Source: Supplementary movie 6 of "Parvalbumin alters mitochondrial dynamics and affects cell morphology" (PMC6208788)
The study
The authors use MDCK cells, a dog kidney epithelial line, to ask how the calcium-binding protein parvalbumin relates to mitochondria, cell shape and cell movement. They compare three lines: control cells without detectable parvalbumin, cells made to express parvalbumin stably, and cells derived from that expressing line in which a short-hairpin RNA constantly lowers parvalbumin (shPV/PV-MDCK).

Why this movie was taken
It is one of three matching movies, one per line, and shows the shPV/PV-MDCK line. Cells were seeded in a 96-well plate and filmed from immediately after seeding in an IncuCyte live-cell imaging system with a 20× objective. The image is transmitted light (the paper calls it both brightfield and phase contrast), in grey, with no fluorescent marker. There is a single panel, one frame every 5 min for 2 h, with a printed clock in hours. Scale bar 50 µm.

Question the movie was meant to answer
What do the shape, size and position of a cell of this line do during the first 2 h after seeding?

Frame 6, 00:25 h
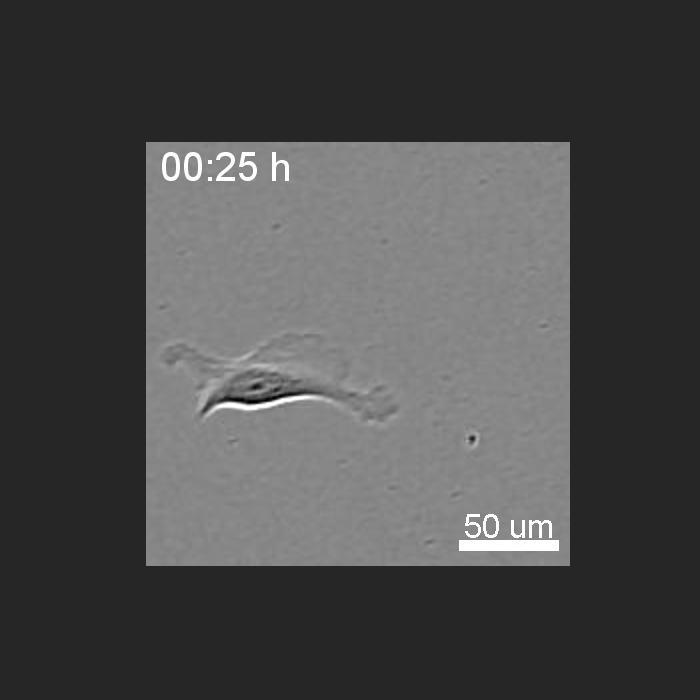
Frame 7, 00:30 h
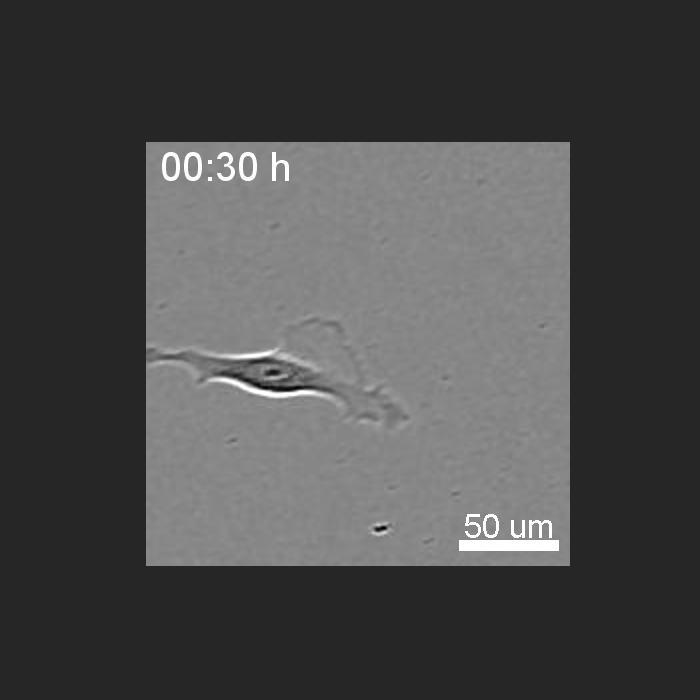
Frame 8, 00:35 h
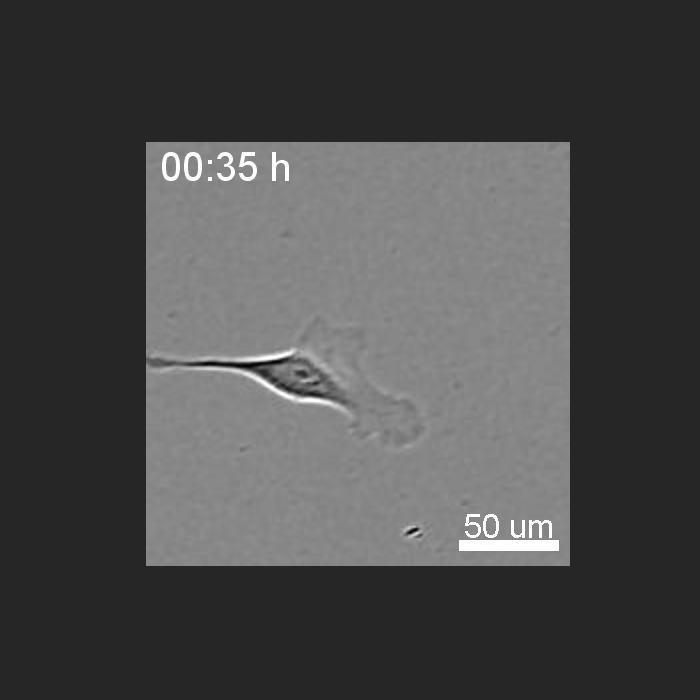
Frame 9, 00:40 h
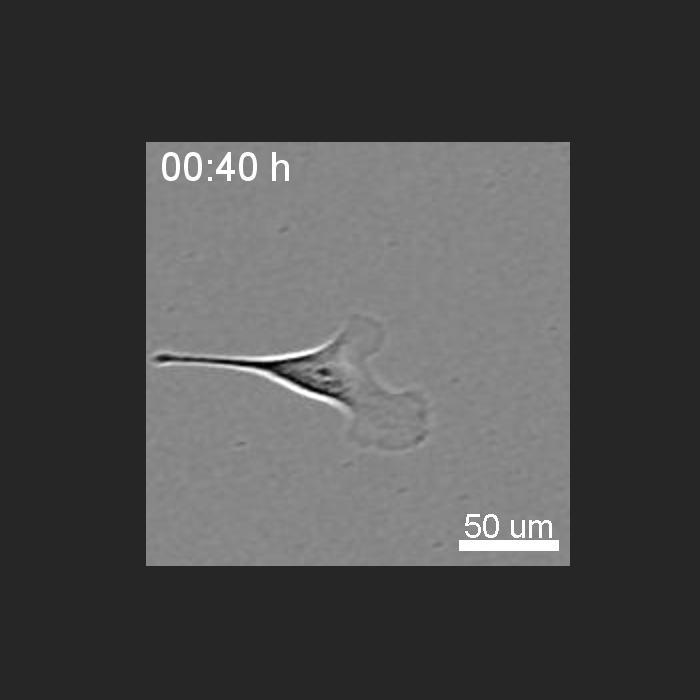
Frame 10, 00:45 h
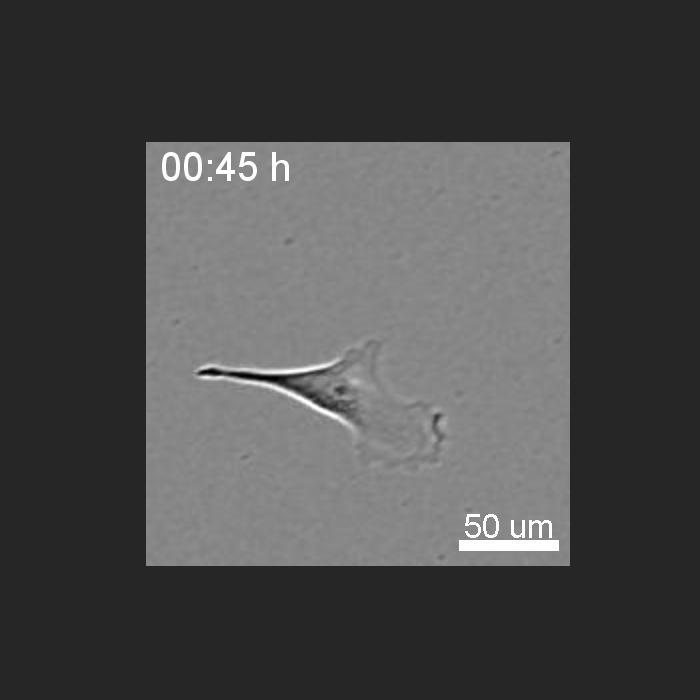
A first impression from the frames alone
Front ruffling recurs in the same 5-min intervals as fast rear retraction and disappears when the rear slips slowly. Seen in frames: the front becomes ragged or folded as the first tail recoils (00:25-00:30). It becomes a smooth rounded lamella while the second tail barely slips (00:35-00:40). A dense fold appears when that tail slips about 18 µm (00:45) and vanishes when slip falls to about 8-9 µm (00:50). Several short folds appear with the 55 µm recoil (00:55), and dense knobs appear along the front after the short tail is pulled in by about 22 and 17 µm (01:10-01:20). Established knowledge: lower membrane tension and returned membrane can favour ruffles over adherent lamella, and rear retraction can alter front actin growth. Inference: the cell may be coupled end to end, so membrane or tension released at the rear decides within one frame whether front actin lifts as ruffles or advances as flat lamella. My notes treated these ruffles one by one; the repeated pairing is new. It was chosen after viewing, in one cell, and focus changes affect ruffle visibility.

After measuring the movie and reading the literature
Front ruffles do not follow tail snaps
In one crawling kidney cell a few front-edge folds coincide with tail slips, but only 3 of 8 fast slips came with above-median folding and the strongest folding came while the tail moved little, so the proposed front-to-rear link is not supported.

What cannot be tested comes first: 5-min frames cannot order slip and ruffle, nothing reports tension or actin, and this is one cell. What can be tested went against the claim. Of 16 measurable steps, 3 of 8 fast rear slips came with above-median front folding and 3 of 8 slow slips with low folding.

A single parvalbumin-lowered MDCK cell spreads, pulls out a long tail, loses it and crawls across the field. The first reader saw front folds whenever the rear slipped fast and a smooth front when it slipped slowly, and proposed that release at the rear decides how the front grows.

The sightings are mostly real. The front is smooth at frame 9, folded at frame 10 and smooth at frame 11. The stage jumps by up to 11 µm, but corrected slips of 19, 8.6 and 57 µm at frames 10, 11 and 12 support the reader's distances.

The rule fails. A score of front darkness finds the frame 10 fold (0.61, 1.52, 0.18 for frames 9-11), yet slip and folding are unrelated inside the claimed window (rho 0.14, 11 steps) and over frames 6-22 (-0.35). Random shifts of the front lines and slips do not change this, and 11 of 15 circular shifts match as well or better. The largest recoil scores 0.58, like the smooth frame 9. Just after the window ends, at frames 18-22, the rear moves 8 µm or less while folding is 1.4 to 3.7.

Evidence for the claim: frames 6-11 give rho 0.90, but a five-step window that good appears in 32% of shuffles. Excluding soft frames 12-14 gives 0.61 (8 steps, p 0.11), and step-to-step differences are weakly positive (0.43 and 0.22, not significant). Folding rises through the movie, so I do not offer the negative correlations as a finding either.

In the control cell a crude score also gives no positive link: its three largest shortenings all have below-median end darkness. The parvalbumin cell is too compact to test.

Best reading, about 80% likely: chance overlap of two common activities. The late folding in a stalling, shrinking cell suits the reported inverse link between ruffling and migration (PMC11507850); adhesion was not imaged, so this is inference. Long-range coupling is known in other cells (PMC13279283), but this movie adds no evidence for it.

The source paper measures speed, circularity and protrusion area, not front-rear timing (supplements). Its '60 min' panel matches frame 10, clocked 00:45.

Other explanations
1. Rear release lowers membrane tension and triggers front ruffles within one frame (about 7%). For: f6, f10. Against: f17-19, f22 and weak f12; 3 of 8 fast slips. Order cannot be seen at 5 min per frame. 
2. State change: coupling only while the cell has a long stretched tail (about 8%). For: rho 0.90 over five steps. Against: such a window arises in 32% of shuffles; the largest recoil, which should be the best case, scores low (though that frame looks soft). 
3. Focus or contrast loss hides ruffles at f12-14 (about 40% that it affects those frames). For: edge gradient 59 at f11, then 34, 33, 27, then 47 at f15; doubled, streaked edges. Against it as the whole answer: the gradient is also low at f18-22, where folds are strongest, and cell shape alone can change it. 
4. Stage jitter creates the slips: jitter up to 11 µm is real, but corrected slips agree with the reader's. 
5. Slow rise of ruffling with time drives the negative correlations (likely; about 60%). It removes the negative sign as a finding but does not restore the claim: differences stay non-significant.

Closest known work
Nearest opened: PMC11507850, a review stating that ruffle frequency is inversely related to cell migration and follows inefficient lamellipodia adhesion. Same: ruffling is strong here as the cell stalls. Differs: no tail-slip timing, and adhesion was not measured here. 
PMC13279283 (opened): HL-60 cells; rear Rho contraction activates Rac at the far end through cortical flow and PIP2, and front protrusion activates rear Rho through membrane tension. Same: long-range front-rear coupling. Differs: optogenetic, other cells, no recoil-ruffle pairing. 
PMC4900667 (opened): neutrophils; membrane tension limits actin assembly through PLD2-mTORC2. 
PMC3086868 (opened): keratocytes; tension assumed to equilibrate across the cell, adhesion switches shape mechanism. 
PMC6863396 (abstract opening only): low rear tension drives rear retraction. PMC10881163 (abstract opening only): fibroblasts show transient protrusions and abrupt rear retractions. 
What is left as new: nothing that the measurements support.

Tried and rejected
Tests the claim needs that cannot be run here: order of slip and ruffle (5-min frames), membrane tension or actin readout, tail cutting, many cells. Automatic rear-tip and front-band score: contaminated by specks, cell body and scale label, used only for area; its correlations were also not positive for f6-17 or f6-22. Background registration of the other two movies failed with the main-movie threshold (NaN), then was redone; a few shifts hit the search limit and are not used. Lagged, differenced, soft-frame-excluded, jittered, circular-shift and window-search tests gave no robust positive link. Frames 23-25 excluded (front leaves the field). Front lines were drawn after viewing, not blind.

